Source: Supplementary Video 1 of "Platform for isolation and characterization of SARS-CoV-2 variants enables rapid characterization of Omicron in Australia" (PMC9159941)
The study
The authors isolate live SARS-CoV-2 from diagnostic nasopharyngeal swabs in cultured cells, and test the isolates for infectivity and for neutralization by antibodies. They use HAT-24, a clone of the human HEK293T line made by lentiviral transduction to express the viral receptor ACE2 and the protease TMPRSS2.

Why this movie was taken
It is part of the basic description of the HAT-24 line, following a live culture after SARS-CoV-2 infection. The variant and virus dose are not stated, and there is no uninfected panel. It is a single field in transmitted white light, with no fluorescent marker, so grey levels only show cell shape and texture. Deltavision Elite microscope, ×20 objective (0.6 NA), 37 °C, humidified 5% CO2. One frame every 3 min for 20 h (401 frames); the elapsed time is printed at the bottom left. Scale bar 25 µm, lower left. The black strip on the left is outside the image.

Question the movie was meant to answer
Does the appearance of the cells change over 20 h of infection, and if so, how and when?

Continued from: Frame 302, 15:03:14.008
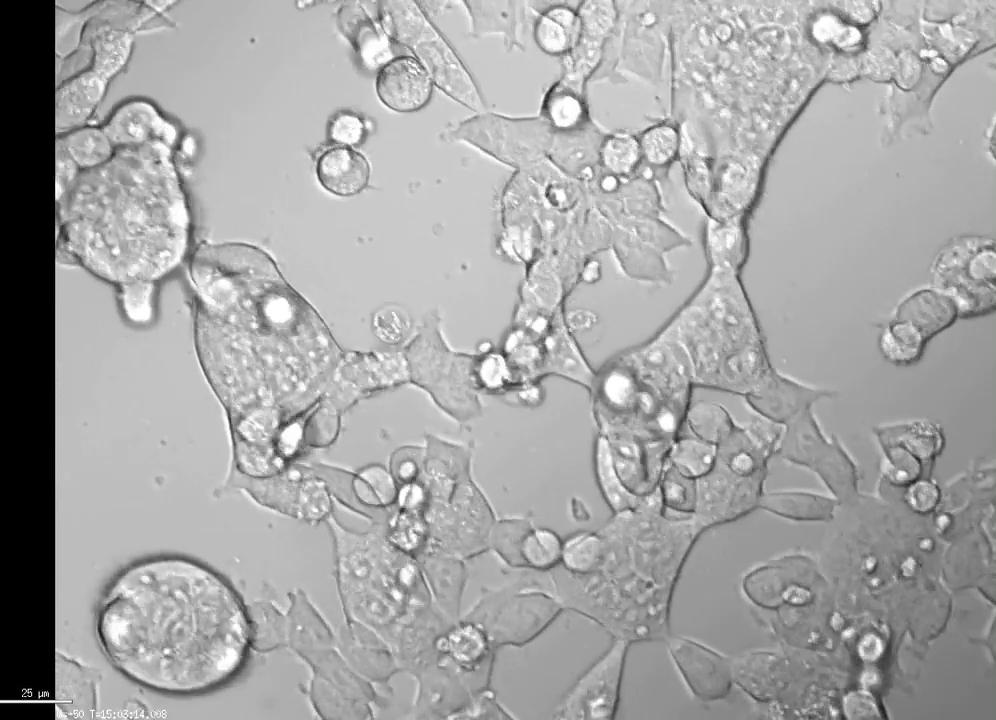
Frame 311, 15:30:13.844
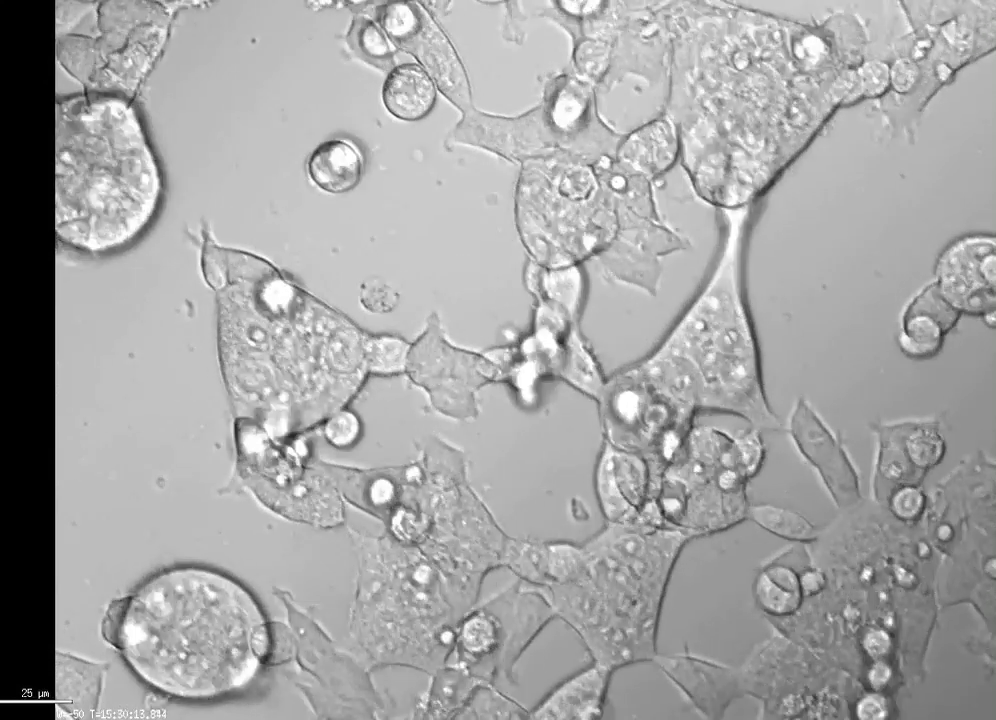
HAT-24 syncytia keep absorbing small neighbours while contraction tests the remaining links. On the upper-left body, the knobs along its top and the stub below it sink into one smooth outline over about 20 minutes, as expected if merged cells come under one tense cortex. Its contact with the large syncytium left of centre then breaks within about three minutes: the body recoils, and the small cell at the junction is left with a pointed, frayed tip, probably retraction fibres. That sudden release suggests tension on an adhesion rather than a wide fusion pore, so touching does not guarantee merging.

Between the lower sheets, the two daughters of the recent division part ways. One loses its outline at the edge of the right-hand sheet within about ten minutes, through fusion or rapid flattening onto it. The other softens and flattens beside a flat cell, but borders remain on that bridge, so normal spreading after mitosis may be enough. Beside the central body, borders among a few round cells fade while lobes persist, so fusion there is uncertain.

Between two right-hand syncytia, a beaded link is drawn into a smooth, thin neck, probably by pulling from both ends. The isolated pair now appears as one outline, but stacking or engulfment could explain that. Large syncytia show no visible lysis.

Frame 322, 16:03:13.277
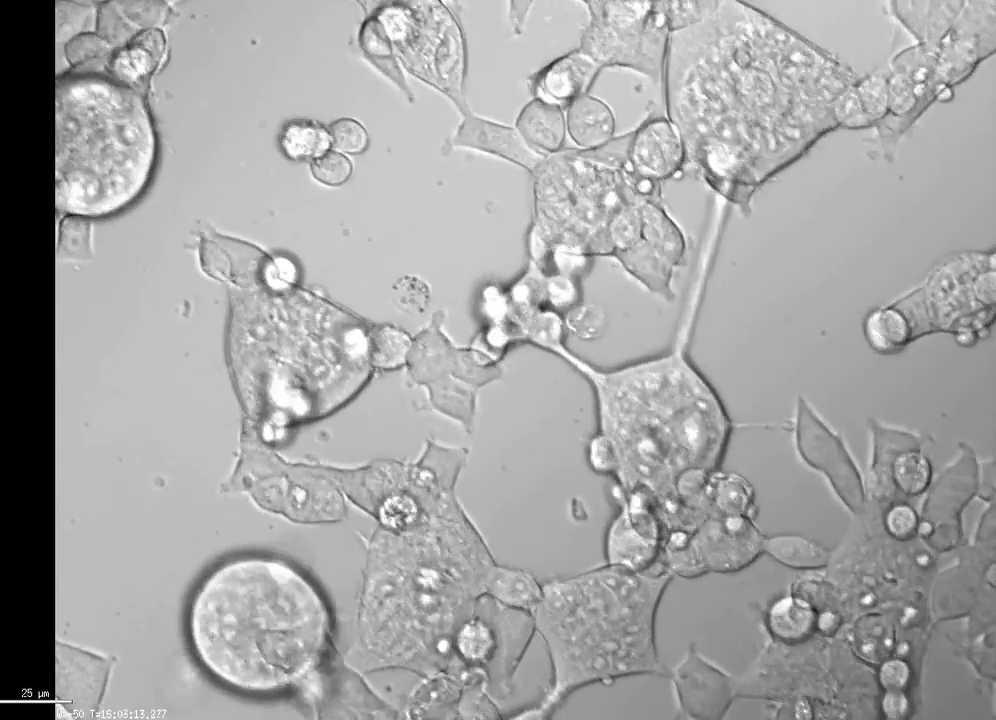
HAT-24 syncytia are now shortening against their remaining links while still taking in round cells. The lower of the two right-hand syncytia rounds away from its partner, and their tapered neck becomes a long, straight, even tether within about 15 minutes. It also leaves a hair-thin thread to a spindle-shaped cell beside it, probably a retraction fibre. Actomyosin contraction is probably emptying the neck of cytoplasm faster than its membrane and cytoskeleton can detach; whether the two bodies still share cytoplasm cannot be seen.

The lower-left syncytium loses the small cap on its outer side within about 15 minutes, then becomes a near-perfect sphere. A round cell in the upper middle disappears into a broad granular neighbour, and another on the lower sheet fades within minutes; fusion is likely, though flattening could explain the latter.

The isolated pair separates again, so stacking explains its single outline better than fusion. It then shows three bodies, perhaps after one cell divided. A frayed, pale vesicle beside the bright central cluster suggests local death, but the large syncytia stay intact.

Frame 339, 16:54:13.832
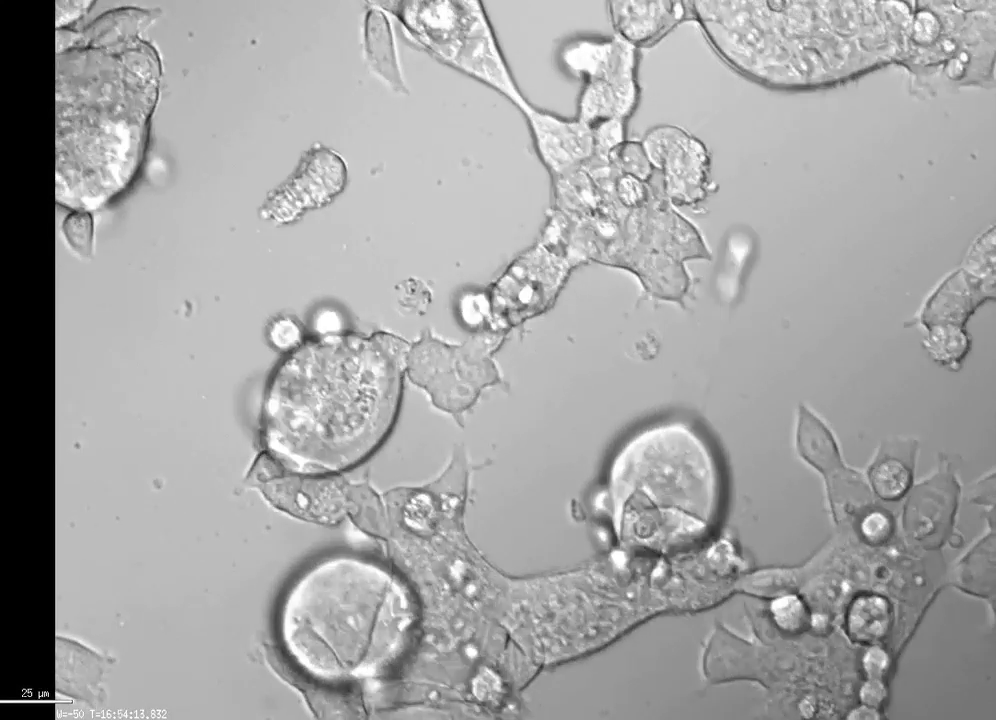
HAT-24 syncytia are now breaking their last links and rounding up, while the lower sheets close together. The lower right-hand syncytium loses its thread first, then its arm to the bright central cluster, leaving a stub that it soon resorbs. Its tether thins over about half an hour, with its contents collecting as a swelling near the upper end. In the last nine minutes the tether parts, the upper partner withdraws its pointed corner into a smooth curve, and the swollen piece is left drifting free. That linked release suggests actomyosin tension pulled on both bodies. The large oval left of centre rounds more slowly as its top corner detaches.

Below, two granular sheets draw together within half an hour into one band. Their upper parts look continuous, probably through fusion, but a small wedge-shaped gap and cell edges still mark the lower part of the junction. The lower-left sphere shifts onto this sheet without visibly merging, and the lines inside it are probably borders seen through it.

The isolated group packs into an elongated cluster: one part blebs strongly, but a smooth cell keeps its rounded end, so fusion is not shown. At the left edge, a sphere flattens against its small neighbours. No large syncytium visibly lyses.

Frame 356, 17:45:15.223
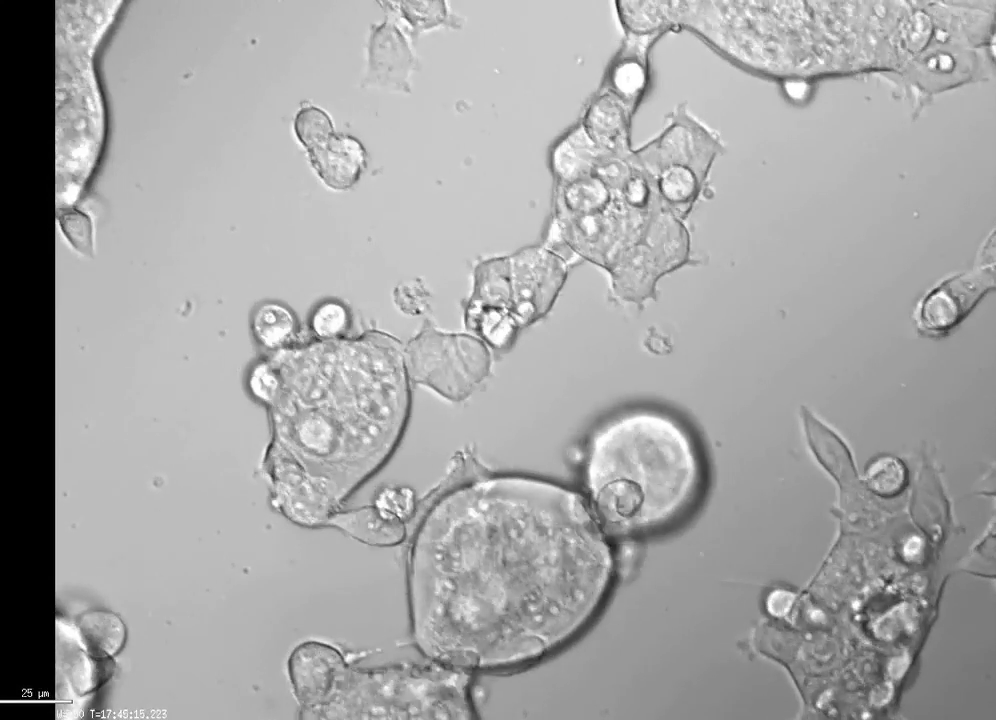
HAT-24 syncytia complete another large fusion, then contract away from their neighbours. The lower-left sphere still sits on the granular band at about 17:03, but three minutes later its inner edge has gone, and within nine minutes the band is a much thicker body under one smooth outline. Contact persisted for some time before this rapid collapse, so pore formation or widening, rather than touching, was probably the slow step; with spike and ACE2 in other cells, fusion likewise often follows contact by minutes but can lag much longer (PMC8104966). The body's right arm then lets go within about nine minutes, and actomyosin tension probably rounds it into an oval over the next 20. It draws the other sphere along at its rim, with their border intact.

The central cluster similarly breaks its long upper arm and recoils. Left of centre, the oval shows clearer round inclusions, probably vacuoles or engulfed cells.

The isolated cluster becomes two distinct lobes with smoother edges, so reversible blebbing fits better than terminal death. The loose piece of the broken tether, shortened into a bright body, drifts to the edge of the upper-right syncytium without visibly fusing. No large syncytium visibly lyses.

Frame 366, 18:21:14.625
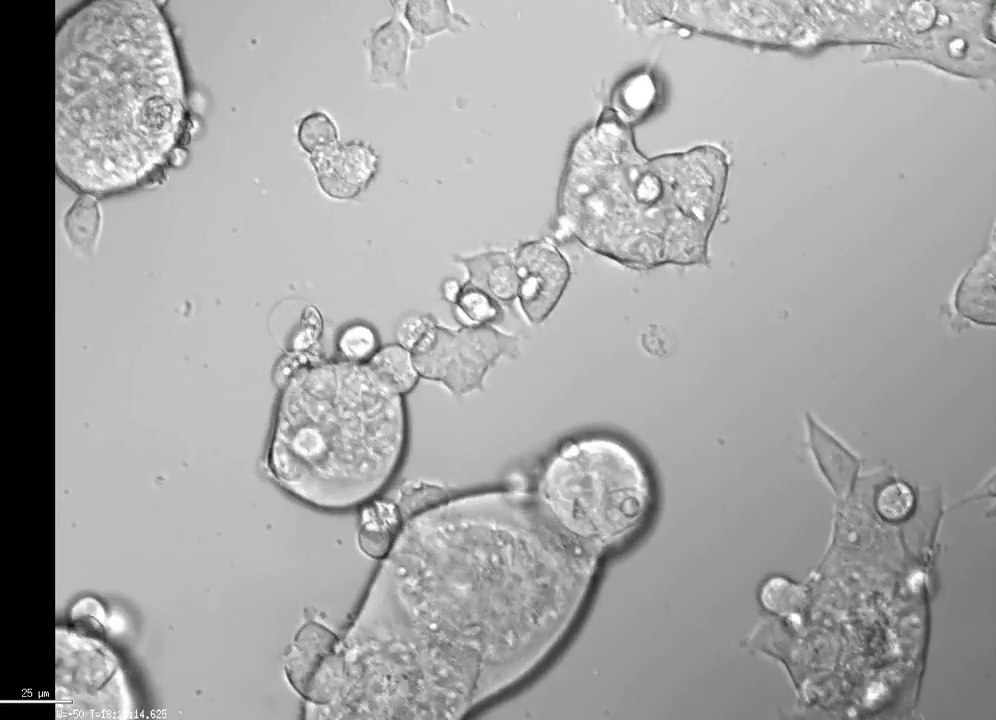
HAT-24 syncytia are still merging and rounding, but a small cell now shows the clearest lytic death so far. On top of the oval left of centre, a round cell begins to lift a clear blister by about 17:51, balloons into a thin-walled pale vesicle by 18:00, then leaves a shrivelled remnant within a ghostly outline. Membrane failure after swelling fits; infection as the cause is unproven. A round cell beside it shows a straight internal bar, possibly a metaphase plate.

The large lower oval keeps a notch against the sheet below until about 18:09, but six minutes later one smooth contour spans both, with a faint internal border left. Fusion is likely, with contents mixing more slowly. Beforehand, its contents gather inward, leaving a clear rim; in other spike-driven syncytia nuclei clump centrally (PMC8104966), which may contribute. The sphere still keeps its border.

The oval left of centre takes in the small granular body at its lower end: the outer notch goes within about ten minutes, and the whole becomes one rounded outline. The cluster below the upper-right syncytium loses most internal borders and acquires a taut edge, probably by fusion, while their link thins to a thread. The isolated lower lobe roughens again, supporting reversible blebbing. Large syncytia remain visibly intact.

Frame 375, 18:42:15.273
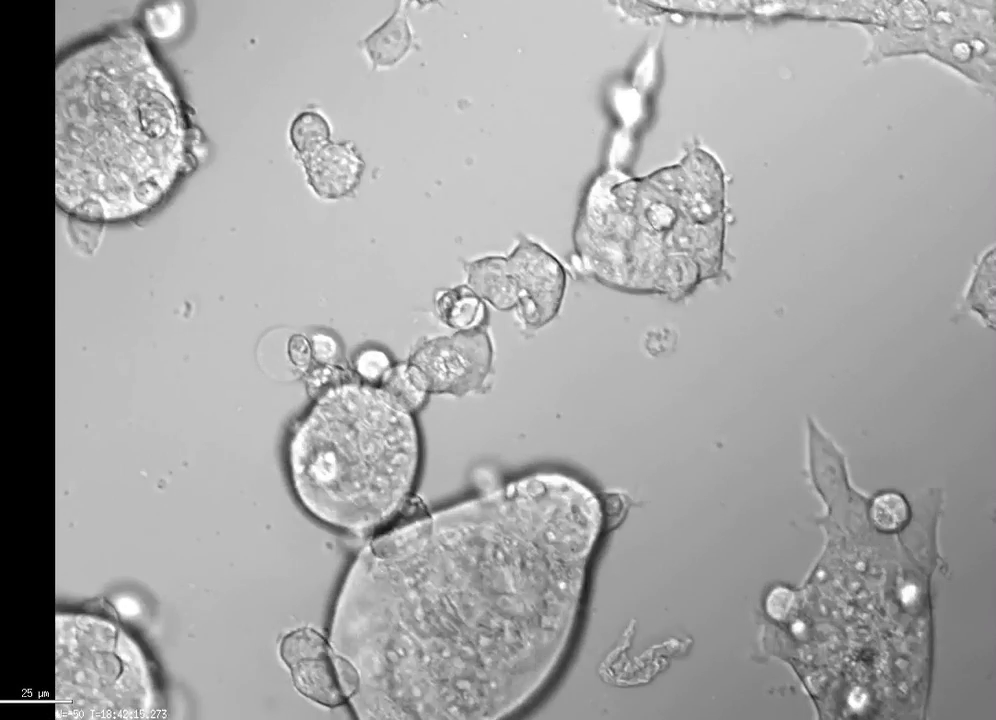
HAT-24 syncytia complete another large merger. The sphere carried at the lower body's rim since about 17:45 finally joins it. Its dividing line fades and its notch opens over roughly 15 minutes, then within the last few minutes one smooth, tapered contour spans both. This fits a fusion neck widening slowly before cortical tension reshapes the whole. The fainter internal border from the previous merger also disappears, and granules now fill the zones that separated the masses, so contents are probably mixing, although a clear rim remains along the outer edge. A round "inclusion" in the sphere emerges at its edge as a small, frayed cell, so it was overlying or underlying, not a vacuole.

The oval left of centre becomes spherical and meets this giant, but their border remains. The upper-right cluster's concave edge fills in, while its threadlike link becomes a beaded column, probably a cell stretched along it.

A ragged remnant appears suddenly in open space, probably drifted in, so it does not show local lysis. The large syncytia stay visibly intact.

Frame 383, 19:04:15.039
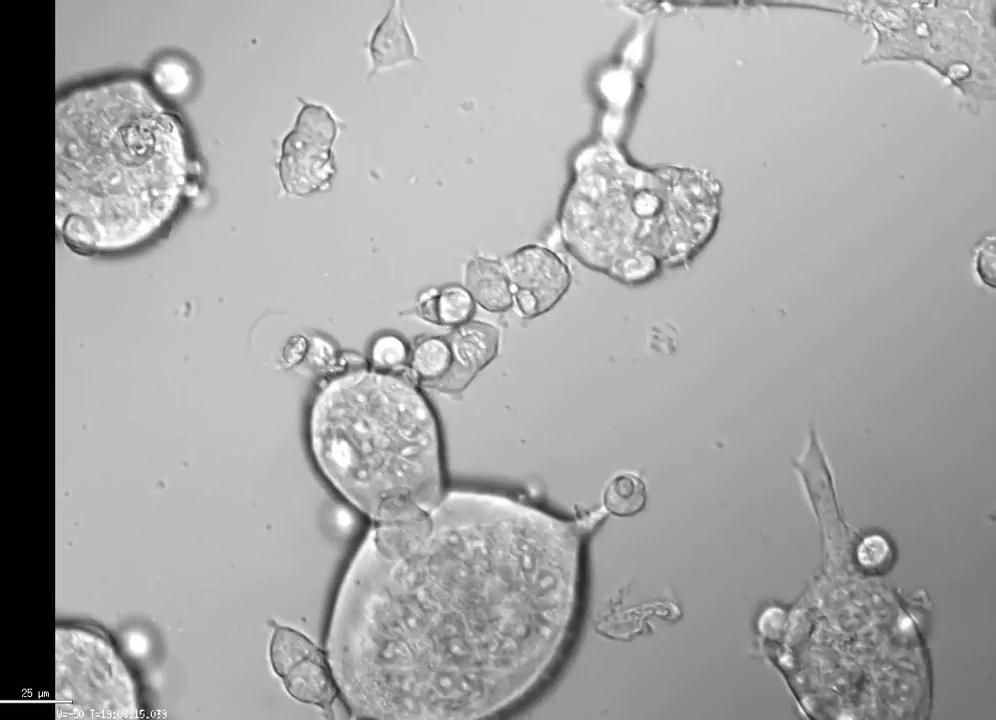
HAT-24 syncytia are tightening another large contact, which may lead to fusion. The sphere left of centre still meets the giant at a narrow, dark contact at about 18:51. Over roughly the next 10 minutes, the notch opens and a broad neck forms with smooth, continuous flanks. Two processes could do this: spike-driven pores that merge and widen, or adhesion, perhaps through spike bound to ACE2, that zips the two surfaces together while each keeps its own membrane. The sphere keeps its form, a clear zone still separates the two granular masses, and two small cells overlap the neck, hiding any septum there. Membrane joining is therefore not shown, and no mixing is visible.

The giant also loses its tapered end as cortical tension rounds it, leaving a small cell on a drawn-out stalk, so that contact is adhesive or incompletely fused. The upper-right cluster contracts from an angular sheet into a thicker, two-lobed body within minutes near 19:00, reopening its notch. The lower-right sheet likewise retracts its margins but keeps a stretched upper arm. Shared actomyosin contraction with weakening adhesion fits both. No large syncytium visibly lyses.

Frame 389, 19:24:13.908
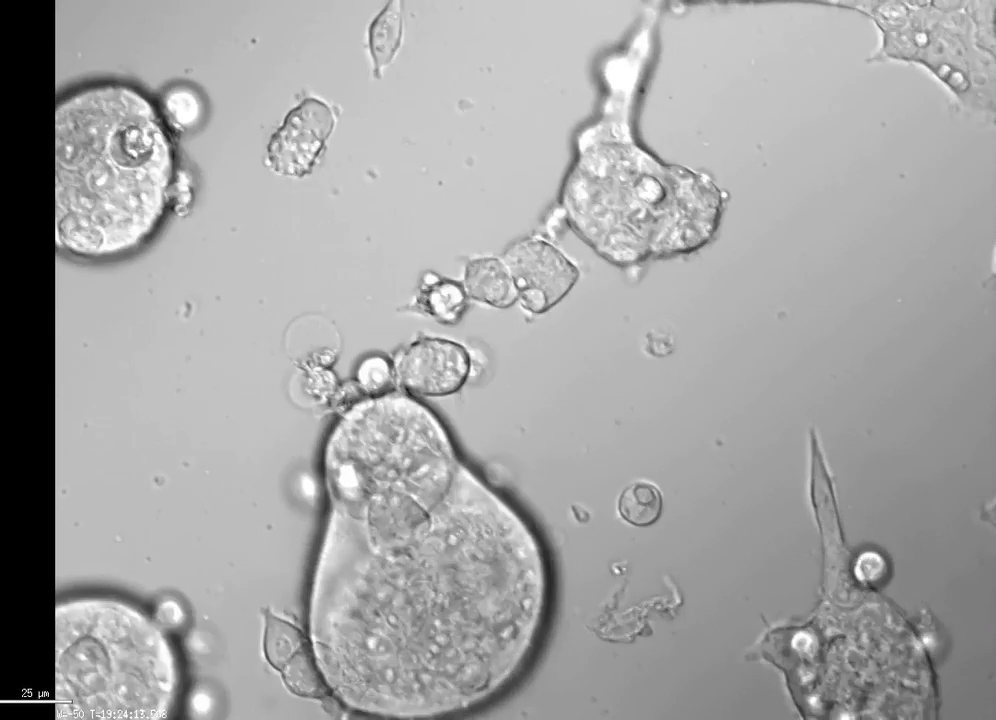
HAT-24 syncytia are drawing the sphere and the giant under one shared contour without yet becoming one compartment. Over about 20 minutes the notches open and the flanks straighten into a pear shape, as tension in both cortices and a widening contact would produce. The granular masses move closer, narrowing the clear zone, but the sphere's lower rim now shows as an arc inside the pear. A remaining septum, or the sphere lying partly over the giant, fits that rim, so a smooth shared outline alone does not prove fusion.

The stalked cell breaks free within a few minutes, leaving a fragment, and the giant's corner smooths. The freed cell stays round and intact, so the link was probably a thin adhesive tether, not a wide fusion neck. Above the pear, an angular cell and its round neighbour draw into one oval whose internal lines fade late, probably by fusion.

Small cells fare worse: a second faint balloon appears around granular remnants beside the earlier ghost, suggesting another lytic death, and a round cell in the chain becomes strongly blebbed. The large syncytia still show no lysis.

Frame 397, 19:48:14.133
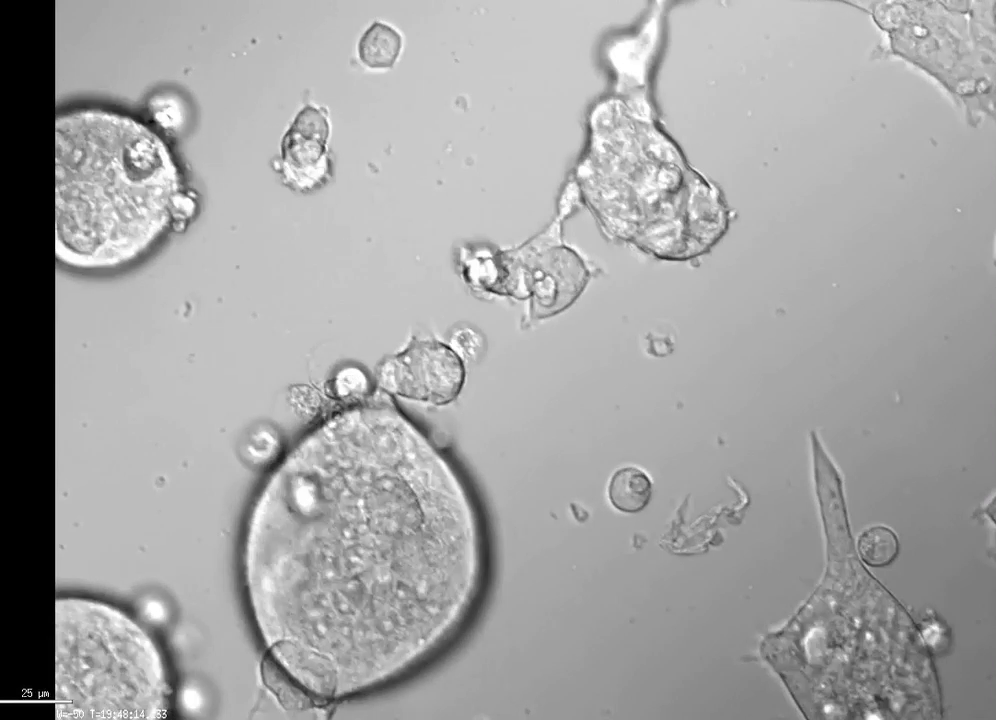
The HAT-24 sphere and giant probably fuse in this interval, and abruptly. The sphere's rim stays sharp inside the pear until about 19:36, although the flanks are already smooth. Within the next three minutes that rim disappears and the two granular masses become continuous. Tight adhesion or a small pore could have shaped the shared outline first, and sudden loss of the remaining septum then let the contents mix. Cortical tension draws the pear into a teardrop, pointed where it is still pulled toward the small oval above. A short inner arc remains, perhaps an overlapping cell.

The angular cells at the giant's base end up overlapping its lower tip, one outline still distinct, so they need not have fused. In the chain, two touching cells flatten and become angular, but a border still shows between them, so spreading rather than fusion explains it, while the blebbing cell stays distinct. The upper-right cluster lengthens and shows lobes again, so its fusion may be incomplete. The ghost above the giant grows very faint but keeps its thin wall, as a bag emptied by membrane failure would. No large syncytium lyses.

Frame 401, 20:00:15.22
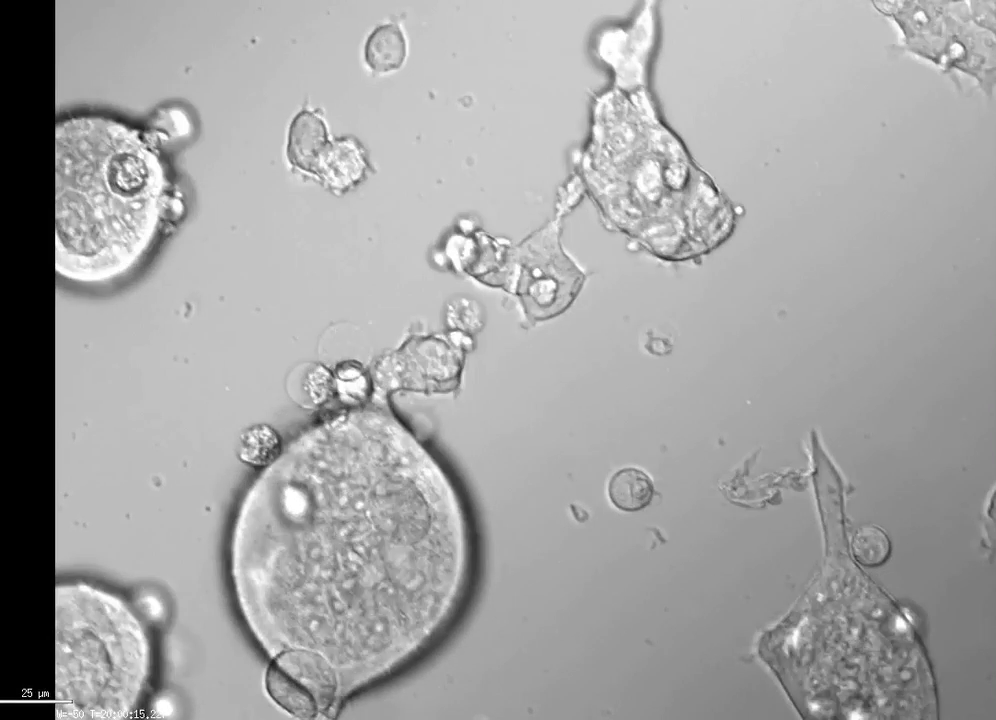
HAT-24 syncytia end the 20 h as giant, contracted but still intact bodies, while the small cells around them show most of the damage. The giant broadens at its rounded end, and its granules stay evenly mixed, consistent with completed fusion. Its point still pulls on the small oval above, which flattens into an angular shape. The cell overlapping its base rounds up with its own outline, so it has probably not fused.

Two thin-walled balloons stand out beside the giant by 19:51. One holds granular contents pushed to one side; the other is nearly empty. Swelling and membrane failure fit both, though infection of these cells is unproven.

The isolated lobes slide apart into one smooth and one strongly blebbing cell, so prolonged contact did not guarantee fusion. In the chain, a border still separates the flattened cells, so they touch or overlap without having visibly merged.

Overall, probable syncytia became convincing between about 8 and 12 h, then grew by repeated merging. Without an uninfected control, the viral cause remains inferred.

